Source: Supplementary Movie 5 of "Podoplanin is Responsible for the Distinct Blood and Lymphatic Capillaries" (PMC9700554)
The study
The authors culture human dermal blood (BEC) and lymphatic (LEC) endothelial cells together, alter them by RNAi, and ask how the two types interact. Podoplanin (PDPN) is a surface protein used as a LEC marker; folliculin (FLCN) was linked by earlier work to keeping the two types separate.

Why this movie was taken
It is one of five two-colour wound healing assays with different cell pairings. Cells were seeded in the two wells of an insert on culture plastic, left 24 h, and the insert was removed to leave a gap. Red and green are membrane dyes marking the two populations, not reporters of gene activity. Red is BEC, green is LEC. Which one carries the RNAi is unsure: the figure legend pairs control (luciferase RNAi) BEC with PDPN-RNAi LEC, but the supplement's caption repeats Movie 4's, FLCN-RNAi BEC with LEC. Single panel; the methods give imaging hourly for up to 48 h; no printed clock or scale bar.

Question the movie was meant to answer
How do the two populations move as the gap changes, and how do they behave if they come into contact?

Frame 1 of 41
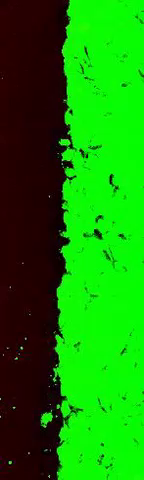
Blood and lymphatic endothelial cells (BECs and LECs) share an ancestry and line adjacent but separate vessels, so each population must keep to its own kind. In culture each forms a flat monolayer held together by VE-cadherin junctions. Removing the insert gives the cells at the margin a free edge; in other endothelia, such cells extend Rac-driven lamellipodia into the space and draw the followers along through their junctions. The assay asks how the two fronts advance and whether, on meeting, they stop, intermingle or displace one another. Whether the RNAi targets PDPN in the LECs or FLCN in the BECs is unresolved, so behaviour cannot yet be tied to either protein.

At the start, the LECs form a nearly confluent sheet, broken only by small slits between cells. Its fairly straight margin still follows the insert wall, with a few rounded bumps and a nearly detached cell or cluster, so migration has probably barely begun. The saturated membrane dye hides individual cell borders and any fine protrusions. The gap holds only scattered labelled specks, probably debris or stray cells. No distinct BEC front is visible, only a diffuse haze in the BEC channel, so the BECs probably lie beyond the field and the populations are not in visible contact.

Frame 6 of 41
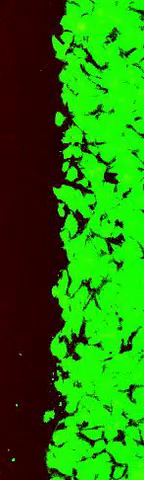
The LECs have begun to reshape along their free edge, but the sheet hardly advances. Over these five intervals, about five hours if imaging was hourly, the straight margin breaks into lobes; the furthest cells move about a cell's width into the gap, while the margin as a whole gains only about a fifth of one. Small slits widen into branching spaces, many of them near the front, and some edge cells become separate islands. Behind several lobes a space opens as the lobe pushes out, as if front cells pull forward faster than their followers can fill in.

Whether junctions are really parting is less certain. The dye is also weakening, and the dyed sheets in the companion LEC-LEC movie open in the same way, so thin lamellae may still bridge many of these spaces. The lobes and shifting islands are real movement; traction outweighing VE-cadherin adhesion is only one reading of the spaces.

The cluster lying ahead of the margin hardly moves, so not every exposed cell migrates. No BEC front has appeared, so these changes precede any visible contact with BECs and cannot be a response to touching them.

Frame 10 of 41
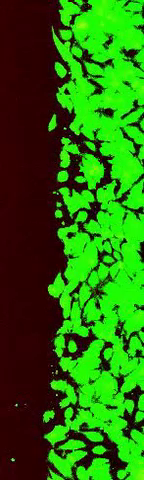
The LEC front stalls while the dyed sheet resolves into separate bodies. Over these four intervals the spaces lengthen and join deep into the sheet, so patches that looked continuous become rounded or spindle-shaped bodies, yet the margin gains almost no ground. One lobe's tip even thins and draws back. Openings without advance weaken my earlier idea that leaders outrun their followers. Cells may be shortening through actomyosin contraction, or parting where VE-cadherin adhesion is weak. But the deep bodies emerge almost in place, and a similar breakup occurs in companion LEC-LEC and BEC-BEC pairings, so much of it probably reflects dye fading or being internalised from thin cell edges. True junction loss cannot be read from it.

The movement that is clear is individual and poorly directed. A detached cell shifts slightly outward, mostly early, then nearly stops, while an edge cell stretches into a long spindle along the margin rather than across the gap. Such cells are polarised and motile but not moving as a coordinated front. With no BEC front visible, the stall cannot yet be read as repulsion by contact.

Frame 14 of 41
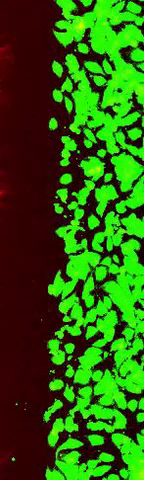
The first BECs are probably now crossing the gap toward LECs that have stayed almost in place. BEC dye appears at several separate points along the side of the gap opposite the LECs, barely visible one frame ago and clearer now. This patchiness would fit a few leading cells or protrusions ahead of the main front, although the signal is too faint to outline cells. How far they have travelled is unknown because their starting edge is outside the field.

The LECs show no net advance. Near the margin, one continuous patch opens a hole, then splits within about three intervals into several compact bodies, and the long edge spindle shortens instead of crossing. The spindle's shortening fits contraction, but the splitting may largely be dye leaving thin cell edges, since it recurs across the sheet and in the companion pairings. Both populations have free space ahead, so the difference probably lies in the cells, whether type, knockdown, density or condition. It is unlikely to be type alone, because LECs in companion movies do migrate into their gaps. A wide gap still separates the two fronts, so contact cannot explain the LEC stall, though secreted signals might.

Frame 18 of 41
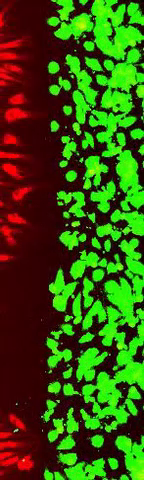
The BECs are now clearly invading the gap, as the earlier faint patches suggested, while the LECs still hold their ground. Over these four intervals the leading BECs gain roughly two LEC widths at a fairly steady pace. Many are elongated along their path, and several cell bodies now lie wholly within the field. This polarity toward open space fits Rac-driven protrusion at the front with myosin pulling up the rear. The front is uneven, with two groups separated by a long stretch without visible BECs. Dark spaces between BECs suggest loose streams, though unlabelled cells or thin lamellae may bridge them.

The LECs change shape without advancing: a pointed edge cell rounds up, and deeper patches split in places while neighbours rejoin in others. Some contacts may therefore be remade, although bright bodies can merge or part in this strongly saturated signal without any change in adhesion. A dark strip still separates the populations, so the BECs show no visible slowing or avoidance to interpret yet.

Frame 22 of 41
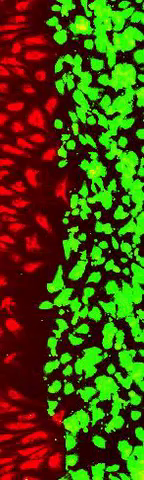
The BECs have crossed most of the gap and are meeting the LECs, which now give way locally instead of holding their ground. Leading BECs abut LECs at a few points by the last two frames. Where the lower BEC group arrives, the LEC edge draws back by one to two cell widths; farther up, a round LEC stays still until the front is near, then edges away by about a third of its width in the last two intervals. Opposite the stretch BECs are only now entering, LECs largely stay put, and one even extends a pointed tip into the gap. That local match suggests repulsion or displacement by BECs rather than general LEC shrinkage.

Some LECs shift before the dyed cell bodies touch, so faint BEC lamellae, perhaps signalling through repulsive receptors such as Eph/ephrins, may already reach them. Mechanical pushing, secreted cues or continuing LEC contraction remain possible. One leading BEC keeps advancing, then becomes a crescent broadened along the LEC edge, probably redirecting its protrusion. No BEC stream has yet penetrated between LECs.

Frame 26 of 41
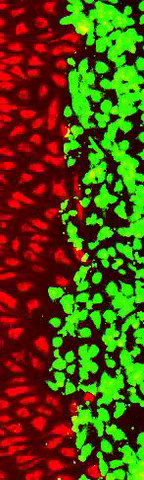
The BECs now close the gap along nearly the whole LEC edge, and most of them stop or turn there rather than streaming through. The LECs yield by about a cell width near the top and bottom. In the last two intervals, LECs several rows behind the edge also shift away, by less with depth, as expected if a push passes from cell to cell. Near the top, separate edge LECs merge into a compact strip along the border, which fits that compression, though renewed LEC adhesion could contribute. Midway down, where BECs came late, the LEC edge shifts little, and the LEC that had pointed into the gap draws back as BECs near it.

The boundary is no longer sealed. The crescent-shaped BEC lengthens along the edge, then slips between small LECs over about two intervals, ending as a thin cell with LECs on both sides. Near the bottom, another BEC enters between LECs and rounds up. Turning along the border fits contact inhibition of locomotion, with entry where LEC contacts are loose. Mixed signal at contacts may be overlapping membranes, dye transfer or engulfed fragments, but bright LECs also gained signal in the BEC channel before any BEC arrived, so mixing alone does not prove contact. These are isolated incursions, not general mixing.

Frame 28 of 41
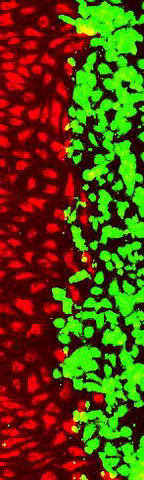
The BECs keep pressing on the LEC border, and nearly the whole LEC edge now gives way together, by roughly a third of a cell width over the two intervals, while compacting and shedding material rather than letting a stream through. Along the late-contact stretch below the middle, an advancing BEC reaches the edge, and the facing LECs draw back and merge from separate cells into one dense patch. That repeats the compaction near the top, and dark spaces behind the border fill as the edge moves in. Both support displacement, though LECs could also be re-adhering on their own. Upper BECs still line up along the border, consistent with contact guidance or inhibited forward protrusion.

Entry remains local. One BEC slides into a pocket between LEC lobes, the earlier spindle shortens but stays among LECs, and the lower rounded BEC drifts slightly deeper.

Near the bottom, a piece of LEC edge separates into a round body that stays against a BEC and carries both signals. It may be membrane torn off at a retracting adhesion or taken up by the BEC; a dying LEC or simple overlap remains possible. One LEC near the top still extends a tip toward the BECs, so retreat is not universal.

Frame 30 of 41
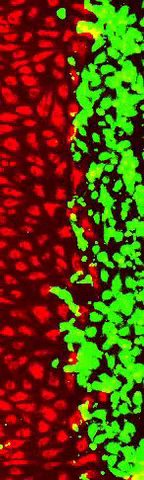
The LEC edge keeps giving ground to the BECs, now leaving pieces behind as it goes. In the lower half, a BEC wedged against the large LEC patch moves inward by about a cell width over the two intervals, while the patch narrows and joins its neighbours. This locally matched motion strengthens the case for displacement, although contraction within LECs reconnecting through VE-cadherin could also pull the edge back.

A round LEC just outside that patch hardly follows and becomes isolated on the BEC side. Near the top, the LEC tip I took as resisting retreat becomes a separate round body that stays among the BECs, while the remaining edge blunts. These may be stranded cells or torn-off fragments, possibly dying. If they are cells, touching BECs is not enough to make every LEC flee.

Below the middle, one LEC stretches into a curved strand with BECs at both ends, suggesting residual adhesion under tension. The earlier incursions persist, but no BEC stream follows them.

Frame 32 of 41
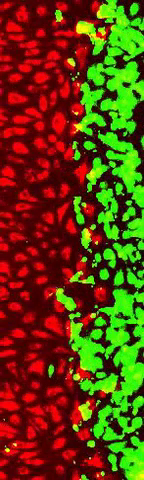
The BECs now displace the LEC edge and slip behind its outermost cells in the same interval. LECs near the border shift away along its whole length, by about a quarter to a third of a cell width on average, and the edge of the large lower patch retreats by up to another cell width. The bright top cluster is the clear exception and stays put, so yielding is general with local anchors. The curved LEC strand shortens mainly by drawing in its BEC-side end, as expected if an adhesion there let go and cortical actomyosin pulled the cell in, supporting the earlier idea of tension.

Midway down, two BECs move in behind narrow LECs aligned along the border, and a third rounds up deeper in a pocket. Another appears between the top LEC cluster and its sheet. Entry is thus more frequent, but still by single cells through existing openings, probably where LEC junctions are weakest.

The stranded LEC near the lower patch elongates and drifts farther among the BECs, opposite to the retreating edge. It is probably an intact cell, crawling or being carried by its neighbours, so BEC contact does not drive every LEC back toward its own kind.

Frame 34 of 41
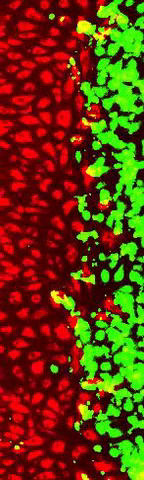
Single BECs are working deeper into the LEC side through pockets they had already entered. Midway down, the two BECs behind the narrow border LECs each move inward by roughly a cell width. The upper one reaches an LEC that separates from its neighbours and overlaps it, while the lower one spreads and dims, probably flattening onto free substrate. Below them, the BEC in the deeper pocket moves up against the large LEC patch, which itself loosens. Lower still, another BEC flattens into a wedge between LECs. Entry thus follows gaps, probably where LEC adhesion is weak, but remains cell by cell. Elsewhere, BECs stay stretched along the border.

A narrow border LEC swings from lying along the edge to pointing across it, and loses its mixed signal as the neighbouring BEC moves on. There, at least, the signal was probably overlap, not lasting dye transfer.

The stranded LEC rounds up and stops drifting outward, weakening my case for active crawling. Near the top, an isolated LEC body divides into smaller pieces, probably fragmenting among the BECs.

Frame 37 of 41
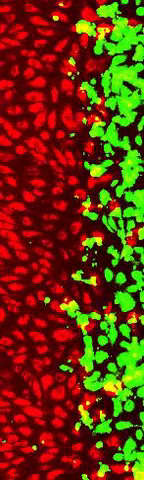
Single BECs keep crawling deeper among LECs, and the LECs around them now loosen and stretch instead of packing together. Midway down, the BEC I described as flattening becomes compact and brighter again as it moves inward by about one to two cell widths, so its spreading was part of migration, not settling. LECs beside its path separate into a fan of thin, nearly parallel spindles. Shear from the passing cell, or the LECs' own migration once their contacts weaken, could stretch them this way. Just above, a BEC pulls clear of the LEC it overlapped, and another turns from lying along the border to pointing inward.

The large lower LEC patch also breaks into more distinct cells, so its earlier compaction was not lasting. At its upper tip a small round body is left among BECs while the remainder draws back, repeating the shedding. The stranded LEC elongates and shifts back toward its sheet, reviving the case for an intact, motile cell, though BECs could be carrying it. Most BECs remain outside, so the border is becoming ragged, not dissolving.

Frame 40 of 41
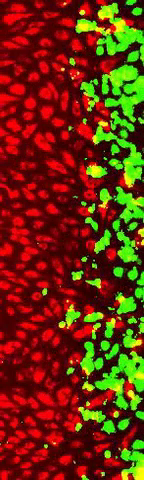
The BECs keep dividing the LEC border into small groups, while most of their sheet stays outside. Below the middle, a thin two-lobed LEC strand at the edge parts into separate bodies, probably as a bridge under tension fails. The curved strand just below it, by now chained to its neighbours, also breaks in two, with BECs between the pieces and LEC tips left on the BEC side. The large lower patch briefly joins sideways, then loses its outer end as a BEC settles deeper between its groups. LEC contacts therefore still seem to form, but many last only an interval or two.

The LEC fan collapses into shorter cells by the next frame, and slender BECs then occupy part of that space. Its spindles were a passing shape, so my shear explanation is less secure; cycles of LEC protrusion and contraction fit equally well. One BEC emerges beside a border LEC and moves inward.

The stranded LEC shortens and edges slightly back toward its sheet, while other isolated bodies remain among BECs. Displacement and single-cell entry thus coexist, with neither a clean boundary nor full mixing.

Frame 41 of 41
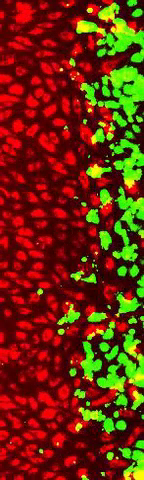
The LECs at the border pull in and in places re-join each other over this last interval while the BECs around them shift only slightly. Midway down, a bent LEC pair draws into one compact body, the longer LEC below rounds up, and two groups behind them link into a chain. Such quick rounding fits cortical contraction, and the linking suggests the LECs can still adhere. The thin two-lobed strand appears joined again, so its bridge was re-formed or never fully lost, but the curved strand below it stays in two pieces.

The movie ends with the BECs having done nearly all the closing and forming a dense sheet up to the LEC edge. Since first contact that edge has fallen back along most of its length by about three cell widths, partly through real LEC displacement and partly through breakup of the dyed cells. BECs mostly stop or turn there and enter singly through gaps, leaving a ragged border with LEC bodies stranded among them. Partial repulsion is plausible, but pushing by the crowded BEC sheet could look similar. With the RNAi identity unsettled, neither PDPN nor FLCN can be credited.

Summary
Endothelial sheets close gaps by crawling from a free edge while VE-cadherin junctions couple neighbours; where two types meet, adhesion, repulsion and crowding set the border. Up to frame 14 the LEC margin gained little ground and the dyed sheet resolved into separate bodies, at least partly because dye faded or left thin cell edges, as the same breakup occurs in the companion LEC-LEC and BEC-BEC pairings. BECs appeared at about frame 14, crossed as uneven groups of elongated cells at a steady pace, roughly 20 µm per interval on a companion movie's scale bar, and met the LECs at frames 21–22. By frame 26 they lined nearly the whole LEC edge, many stopping or turning along it, and their advance slowed to less than half. The LEC edge then fell back along most of its length, by about three cell widths (roughly 100 µm) by frame 41, while LECs compacted, broke up and sometimes rejoined, leaving bodies among the BECs. Single BECs entered through openings between LECs, and the border ended ragged. Hourly imaging would put first contact at about 20 h, but a later analysis of this dataset gives closure at about 8 h and a 24 h limit (PMC10258918), so the interval is uncertain.

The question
Partly answered. Movement is clearly asymmetric: BECs close the gap while LECs stall before contact (frames 6–18), then lose ground after it (frames 22–41). The LEC stall is not a general LEC property here, because LECs advance well into the gap in the companion LEC-LEC and BEC-LEC movies. On contact, most BECs stop or turn along the border, LECs are displaced, and individual BECs enter the LEC side (frames 26–37). The outcome is limited interpenetration, neither a clean boundary nor full mixing. LEC displacement starts at the edge and fades with depth, which fits pushing by the BEC sheet, though repulsion fits too. The later analysis reports sharp BEC-LEC borders, mixing of like pairs and intermediate, finger-like borders with podoplanin-depleted LECs (PMC10258918). This ragged border resembles the last, but that does not settle which knockdown this movie shows, and it cannot credit PDPN or FLCN.

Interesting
First, LECs stall before any visible BEC contact, with open space ahead. Knockdown, high starting density or culture condition could each explain it. I am confident of the stall of the dyed margin, less that no thin LEC lamellae extend unseen: a companion movie with a less clipped display shows dim LECs crawling ahead of bright ones. A junction or actin label in LEC-only gaps, with and without RNAi at matched density, would test it.

Second, BECs enter singly where dyed LECs are already parted. LEC cohesion, rather than recognition alone, may therefore set how far the types mix. Confidence is low to moderate, since the openings may hold undyed LEC edges; even the closed BEC sheet shows bright dye over only about 40% of its area. Live VE-cadherin imaging while strengthening or weakening LEC junctions and counting entries would test this.

Third, LEC bodies stay stranded among BECs; one moves out and then back toward its sheet, and another fragments. Some carry both signals, but LECs gain signal in the BEC channel from the start, before any BEC arrives, so this may be crosstalk rather than shared membrane. They could be surviving cells, torn membrane, or dying cells taken up by BECs. Confidence in any one fate is low. Nuclear labels, a caspase reporter, single-dye controls and confocal sections would separate these.

